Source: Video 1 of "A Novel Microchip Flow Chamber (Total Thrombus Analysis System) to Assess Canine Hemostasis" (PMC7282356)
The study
The authors test a microfluidic flow system (T-TAS) on whole blood from healthy dogs and dogs with inherited or acquired bleeding disorders, alongside conventional clotting and platelet tests.

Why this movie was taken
It compares samples in the platelet chip (PL-chip), which has 25 channels, 40 µm wide and 40 µm deep, coated with type I collagen. Hirudin-anticoagulated whole blood is perfused at 37°C at low shear (1500 per s), from right to left, and filmed by the instrument's video microscope. No fluorescent marker is described. Five labelled panels: top row, healthy control, VWD Type1c, VWD Type1; bottom row, VWD Type1c, VWD Type3. VWD is von Willebrand's disease. Type1c appears to mean carriers: Dobermans heterozygous for a von Willebrand factor (VWF) mutation, with normal VWF level. The Type 1 dog has low VWF (20% of standard); the Type 3 dog has none detectable. Channel dividers separate the channels. Playback is 16 times normal speed; no clock or scale bar is visible.

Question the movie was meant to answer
Where and how does platelet thrombus form over time in each sample, and does this differ between the dogs?

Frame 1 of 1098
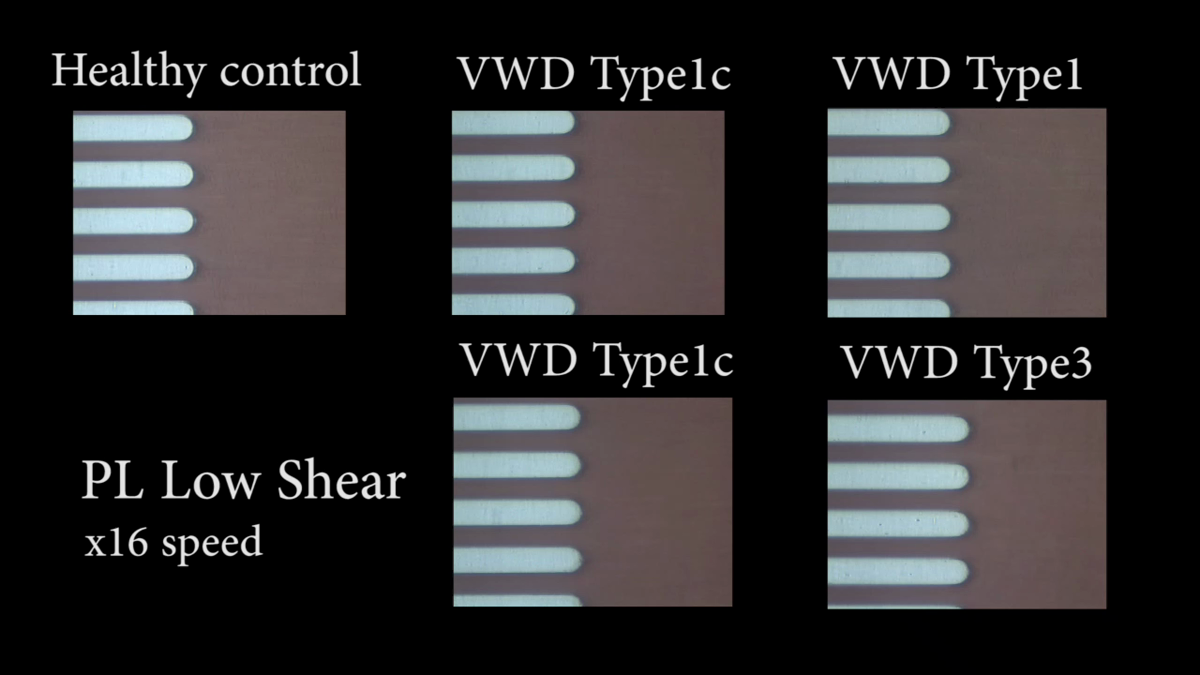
Whole blood from five dogs fills collagen-coated channels that mimic exposed subendothelium, and no platelet thrombus has formed in any of them yet. Blood enters from the open, undivided space upstream and splits between the rounded ends of the dividers into the 40 µm channels.

From other work, VWF binds collagen, unfolds under shear and catches fast-moving platelets through GPIb. Collagen then activates them through GPVI and holds them through integrin α2β1. Released ADP and thromboxane recruit more platelets, which αIIbβ3 links together through fibrinogen and VWF. Hirudin blocks thrombin, so growth here should rest on platelet adhesion and aggregation, with little or no fibrin.

The experiment asks how much VWF this needs. At 1500 per s, tethering should draw on VWF, so the Type 3 dog, with none detectable, is the sharpest test. The Type 1 dog has a partial deficit, while the carriers probably have enough.

At present, red cells darken the channels and the upstream space evenly in every panel, because haemoglobin absorbs light. A platelet mass would exclude red cells and show as a paler patch, and none is visible on the divider ends or walls. All five samples therefore start from a similar, unobstructed baseline, although one frame cannot show flow.

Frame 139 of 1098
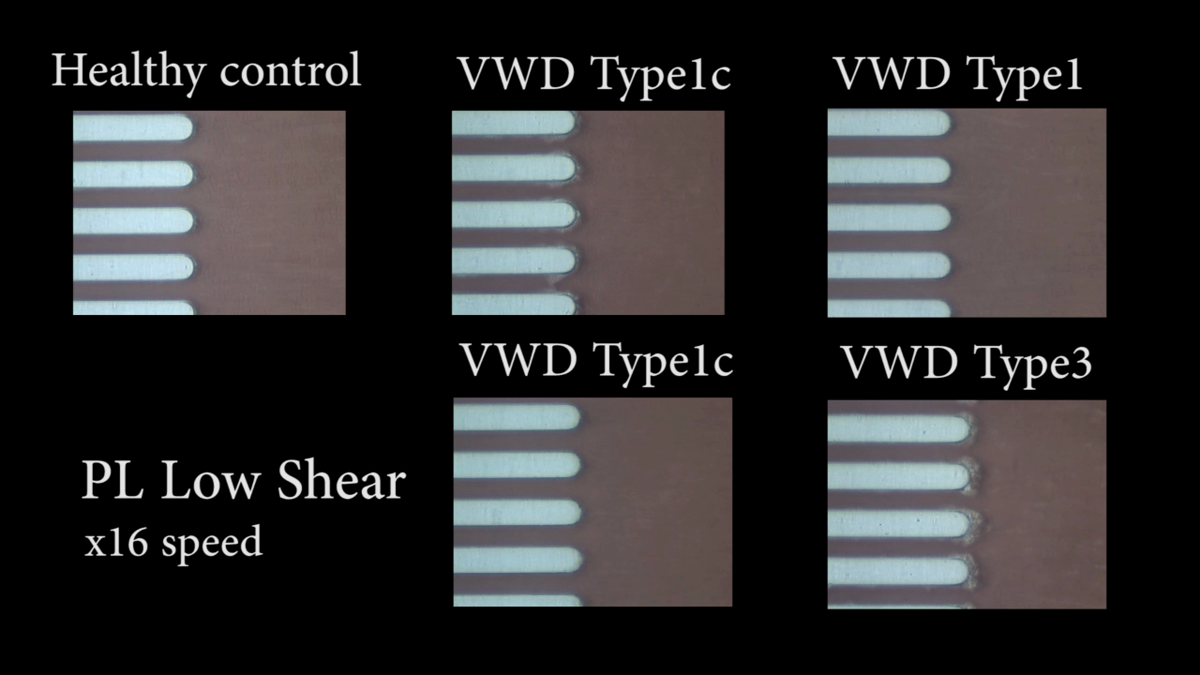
Platelets have begun to aggregate in two of the five samples, and the first is the one expected to struggle most: the Type 3 dog, with no detectable VWF. Pale, granular caps appear on its divider ends about two-thirds of the way through this interval and then thicken, extending upstream into the blood. The upper Type1c carrier follows later, with thin rims around the divider ends and along the walls just inside the channel mouths. The healthy control, the Type 1 dog and the other carrier show no clear deposit yet.

Onset therefore does not track VWF level, which weakens my earlier expectation that tethering here should depend on VWF. Blood stagnates where it meets a rounded divider end, so local shear there is probably well below 1500 per s. Platelets could then bind collagen directly through α2β1 and GPVI, with fibrinogen linking them together. Differences in platelet count, haematocrit or recording start could also explain the order. Red cells still fill the channels, so none looks blocked.

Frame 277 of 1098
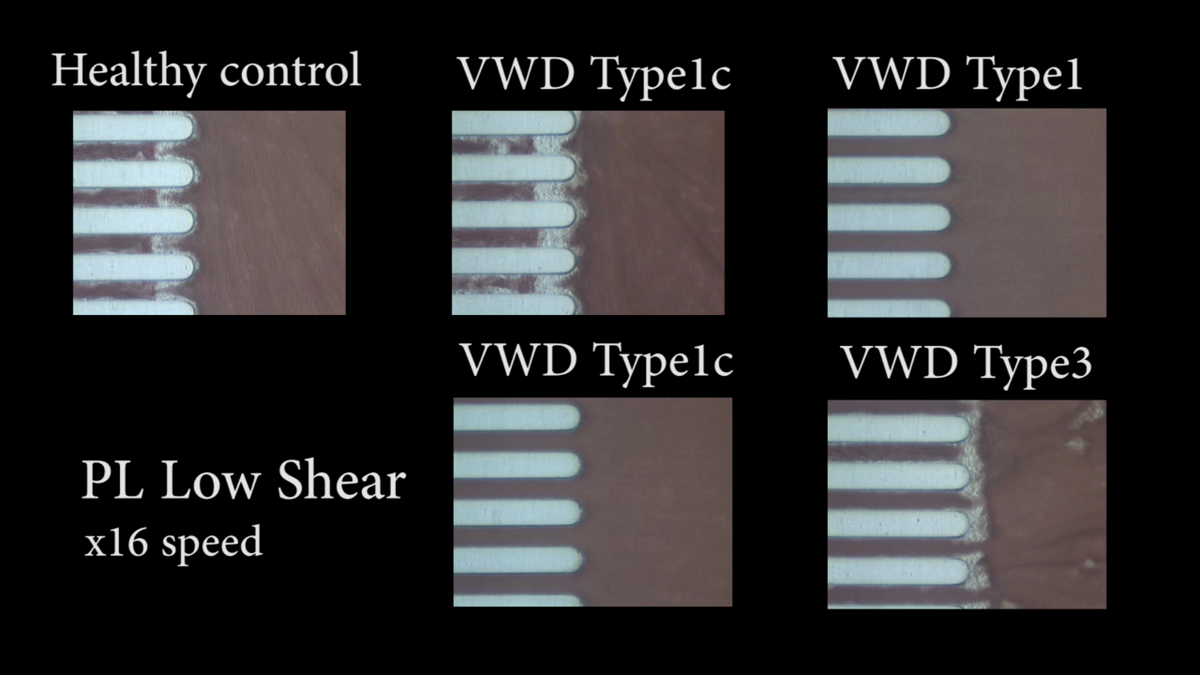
Platelets now build bridging thrombi in the upper Type1c carrier and the healthy control, and where they build differs from the Type 3 dog. In the carrier, the wall rims thicken inward until granular masses span the channel mouths by about frame 170, then grow denser, while further aggregates form along the walls downstream. The control starts later but follows the same course, closing its mouths quickly around frames 227 to 247. Their location inside the channels, where shear is highest, fits VWF-supported capture, with ADP and thromboxane probably driving the rapid growth.

Type 3 platelets instead widen their divider-end caps sideways. Neighbouring caps join across one full mouth in view, and the blood behind turns speckled, which suggests that flow there has slowed. The other full mouths stay open between separate caps, while clumps appear in the wide upstream space. This supports VWF-independent adhesion where shear is low, though clumps carried in from upstream could contribute.

Streaks in the upstream blood of these three samples suggest disturbed or diverted flow, but channel depth hides whether occlusion is complete. The Type 1 dog and lower carrier remain clear, so normal VWF alone does not predict early onset.

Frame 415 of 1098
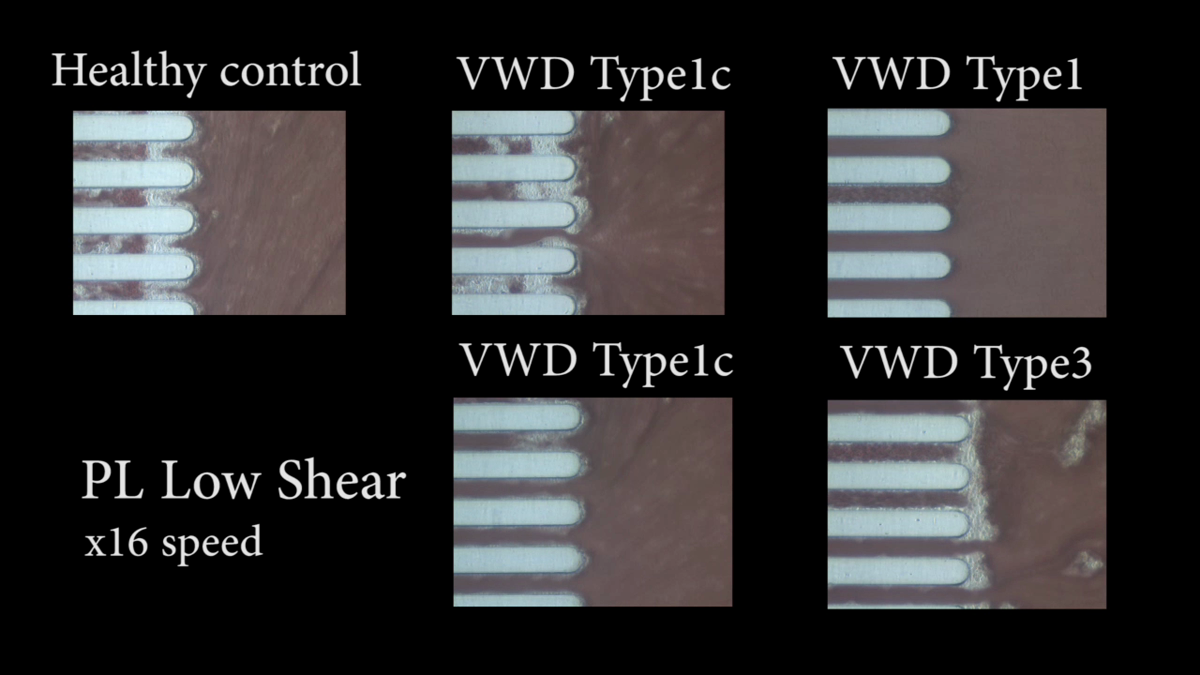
Platelet thrombi in the upper Type1c carrier prove able to fail as well as grow: one mouth-spanning plug disappears late in the interval, leaving a red-cell-filled lane with little on its walls. Streaks in the upstream blood now converge on that mouth, so flow has probably been diverted through it. Pressure behind neighbouring plugs may have torn the mass free; without thrombin, little fibrin would anchor it. Platelets are already rebuilding along the lane's walls and as a small mound just inside the reopened mouth.

The control keeps its plugs and adds aggregates downstream. The lower carrier finally begins: pale rims line its divider ends and walls, and in one channel the mass already nearly spans the lane. The two carriers thus differ mainly in onset so far.

In the Type 1 dog, one channel turns speckled without a visible thrombus. Its red cells have probably slowed enough to be resolved, perhaps behind an obstruction downstream of view. Type 3 caps close a second mouth from outside, and similar speckling in the two channels behind suggests stalled blood, while lanes between other caps stay open and the upstream clumps enlarge.

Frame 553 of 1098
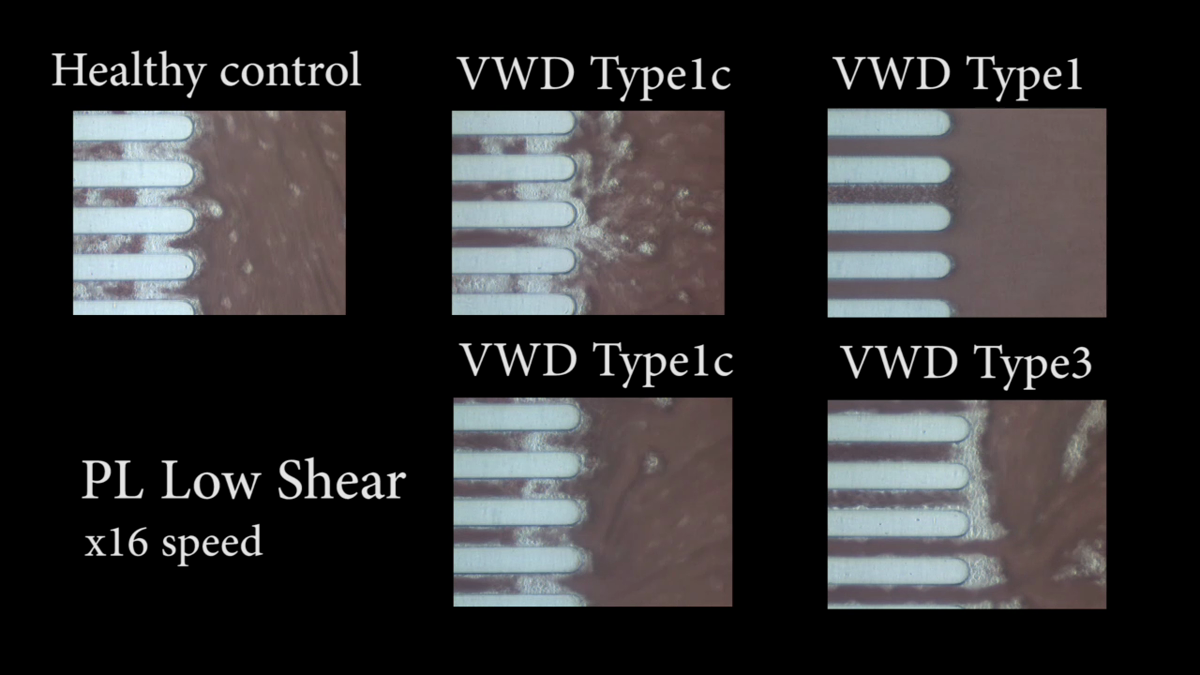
Platelets in the upper Type1c carrier rebuild the torn channel twice and lose the mass twice before closing it from outside. The mound inside the mouth first grows until it nearly spans the lane, then is swept away around frame 436. A second mass grows from the opposite wall, narrows the mouth and disappears around frame 478. Each loss empties the lane within a couple of frames and sharpens the streaks converging on it, so through-flow probably tears young aggregates from the walls. Granular aggregates then form along the converging paths and merge quickly into a fan that bridges the mouth and branches upstream. Flow diverted from plugged neighbours probably supplied platelets, while ADP and thromboxane kept them sticky. Red cells still fill the lane behind, so complete occlusion is unproven.

The lower carrier's wall rims become plugs just inside the mouths, matching the control's site of growth, which strengthens the view that carriers differ mainly in timing. The control's plugs persist. Both samples also gain isolated clumps upstream that hold their positions and enlarge; one control clump merges with a divider end.

Type 3 clumps enlarge, with two mouths bridged and two open lanes still drawing streaks. The Type 1 sample shows only faint nubs on its lowest divider ends, and its speckled channel persists.

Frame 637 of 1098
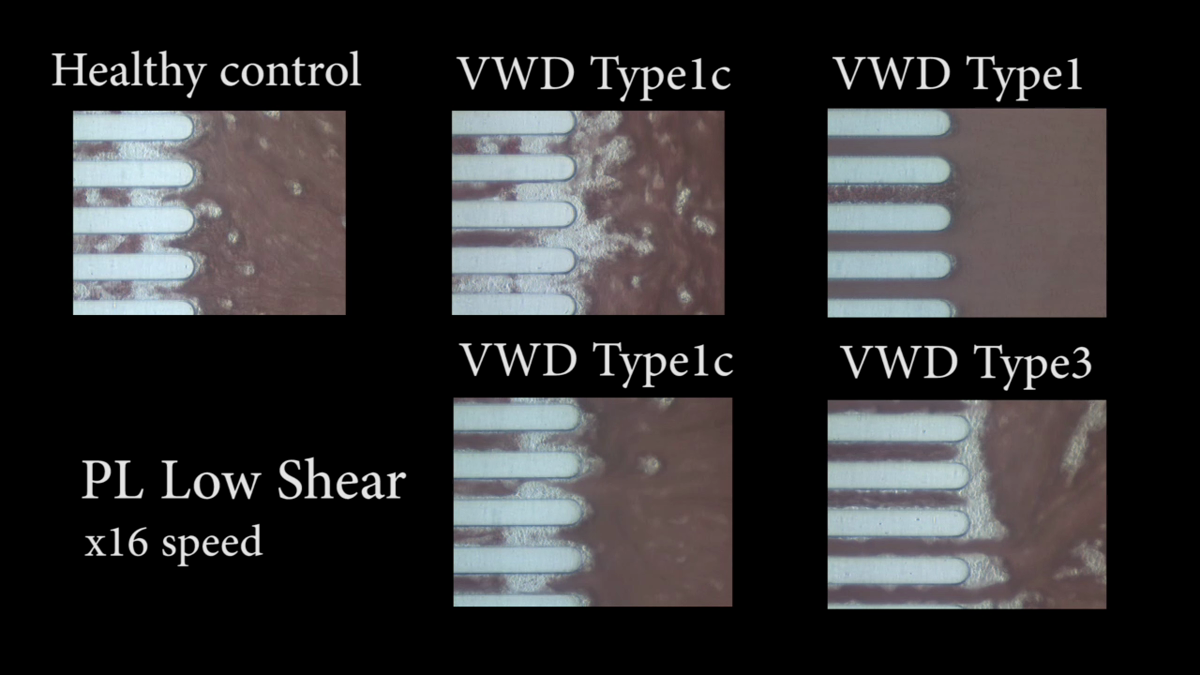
Platelets in the lower Type1c carrier start to lose a plug that had spanned its channel. Late in the interval the mass comes away from one wall, leaving a mound on the other, and streaks in the upstream blood bend toward the gap. Flow has probably found this partial opening, so plugs in this carrier too are weakly held. Its other visible plugs stay in place.

Platelets in the upper carrier consolidate their external thrombus. The branches of the fan thicken, fill the gaps between them and merge with neighbouring deposits, building a porous barrier around several divider ends. No mass tears free there, perhaps because the fan rests on several dividers or because flow has fallen. Clumps farther upstream keep their positions while enlarging, as do those in the control, so they are probably anchored to the chamber surface and recruiting passing platelets.

The VWF-replete samples now also build outside the channels, so external location alone is not a sign of VWF-independent adhesion; plugging probably slows upstream blood and favours it. What still distinguishes Type 3 is that its mouths close only from outside, with small deposits on the channel walls. Its bridges and open lanes persist.

The Type 1 sample now carries thin platelet caps on two divider ends, beside open channels. Aggregation is therefore late and slow here rather than absent.

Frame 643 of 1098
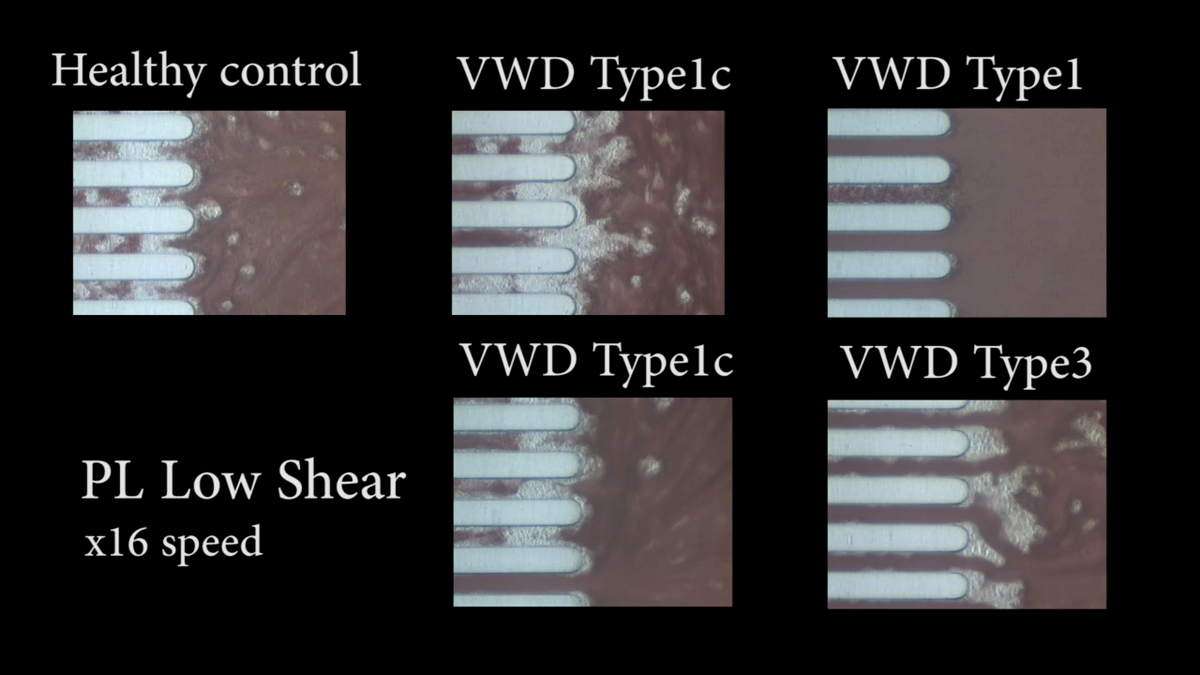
A second plug in the lower Type1c carrier fails abruptly, this time completely: the lowest fully visible lane loses its platelet mass and fills with red cells, while streaks in the upstream blood swing away from the partly opened neighbour and fan toward this mouth. Blood blocked by the remaining plugs has probably found an easier exit. As in the upper carrier, pressure may have torn the plug loose because hirudin leaves little fibrin to anchor it. The deposits on nearby divider ends stay, so attachment failed locally.

The Type 3 thrombus has not broken apart. The camera moved along its row of mouths, carrying the same cap and upstream clump with it and taking most of the bridged stretch out of view. The newly exposed dividers bear separate caps and a branched fan, with red-cell-filled lanes between them. Type 3 platelets clearly form large aggregates, but they close mouths unevenly along the row, and flow through the remaining gaps may limit bridging.

The control and upper carrier change little, and the Type 1 sample keeps its thin caps.

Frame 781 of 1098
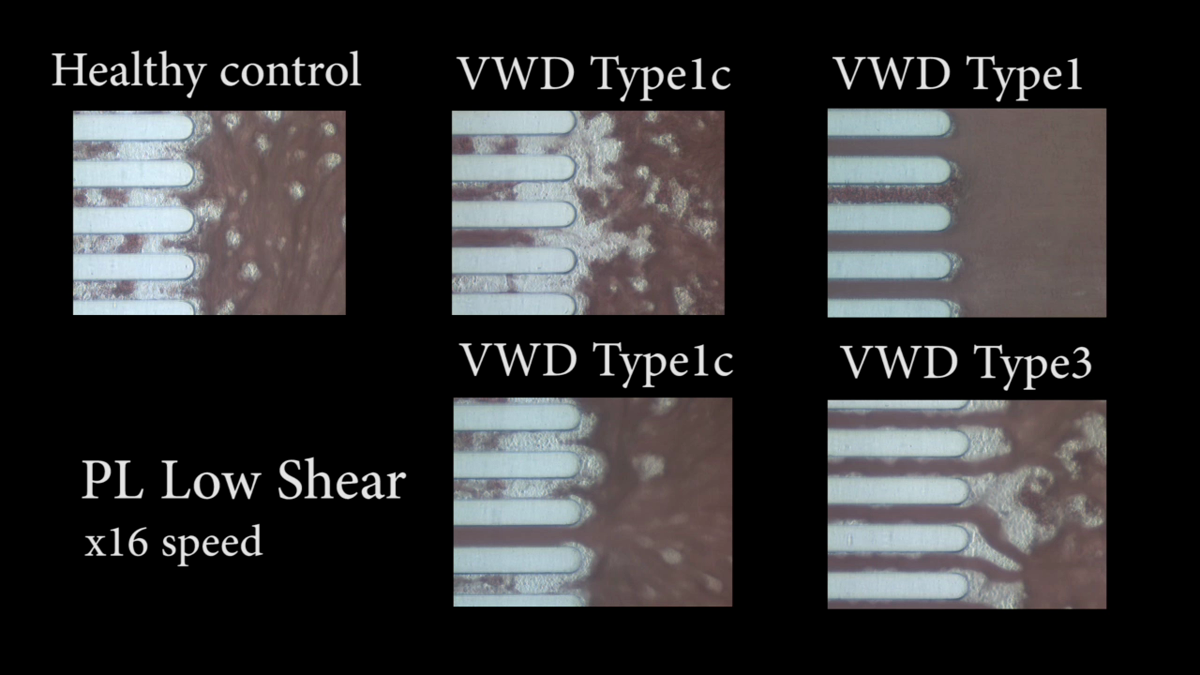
Platelets in the lower Type1c carrier repair two failed channels while losing a third plug. In the reopened lane, deposits grow inward from the walls, but the streaks fanning toward it collapse suddenly around frame 672, before the mass spans the lane. Flow has probably shifted to another opening beyond the view, and the slower stream then lets the mass close by about frame 705. The partly detached plug also grows back across its lane. Late in the interval the plug between these two channels disappears abruptly, and new streaks converge on its lane. Load shifted from resealed channels may have torn it, although weakening within the plug could also explain the loss. These plugs form readily but hold poorly, consistent with hirudin limiting fibrin.

Control platelets keep their plugs and enlarge or add many separate upstream clumps. The upper carrier's fan thickens without breaking, as its upstream clumps grow into irregular clusters.

Type 3 platelets extend their branched fan upstream and toward neighbouring clumps, yet red-cell-filled lanes still wind between deposits into the channels. Persistent flow may favour this pattern.

The Type 1 caps thicken on several divider ends, and small deposits gather at the mouth of the speckled channel, where slowed blood could favour adhesion. Its other visible channels stay open.

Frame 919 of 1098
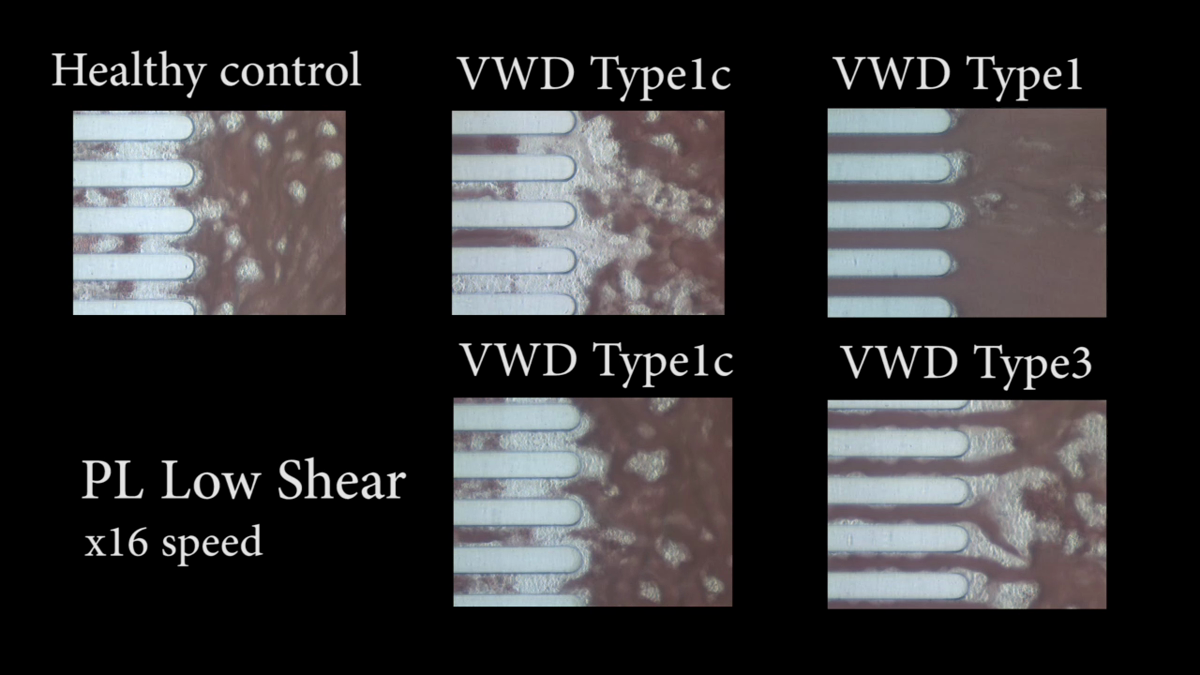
Platelets in the Type 1 sample enlarge their sparse aggregates. The camera moves along the row early on by about two dividers, so the speckled channel leaves view rather than clearing. The two largest caps are the same ones that were growing before the move, while the newly exposed divider ends carry almost nothing. Faint deposits upstream of the caps become distinct clumps by the end, and every visible channel stays filled with red cells. Growth is therefore local and slow. Low VWF probably limits capture, but Type 3 platelets build far more with none detectable, so platelet count, platelet reactivity or haematocrit may matter too.

Platelets in the lower carrier refill the last failed channel early, and its converging streaks fade as upstream clumps enlarge and multiply. No further plug tears free. Slower flow after resealing would reduce the load on the plugs and favour this outside growth.

The upper carrier's upstream clusters merge into a broad branching mass, whereas the control only enlarges its clumps. Type 3's fan thickens until its tip nearly meets the long cap on the next divider, pinching one lane to a slit. The other lanes remain wide, with only thin deposits along channel walls.

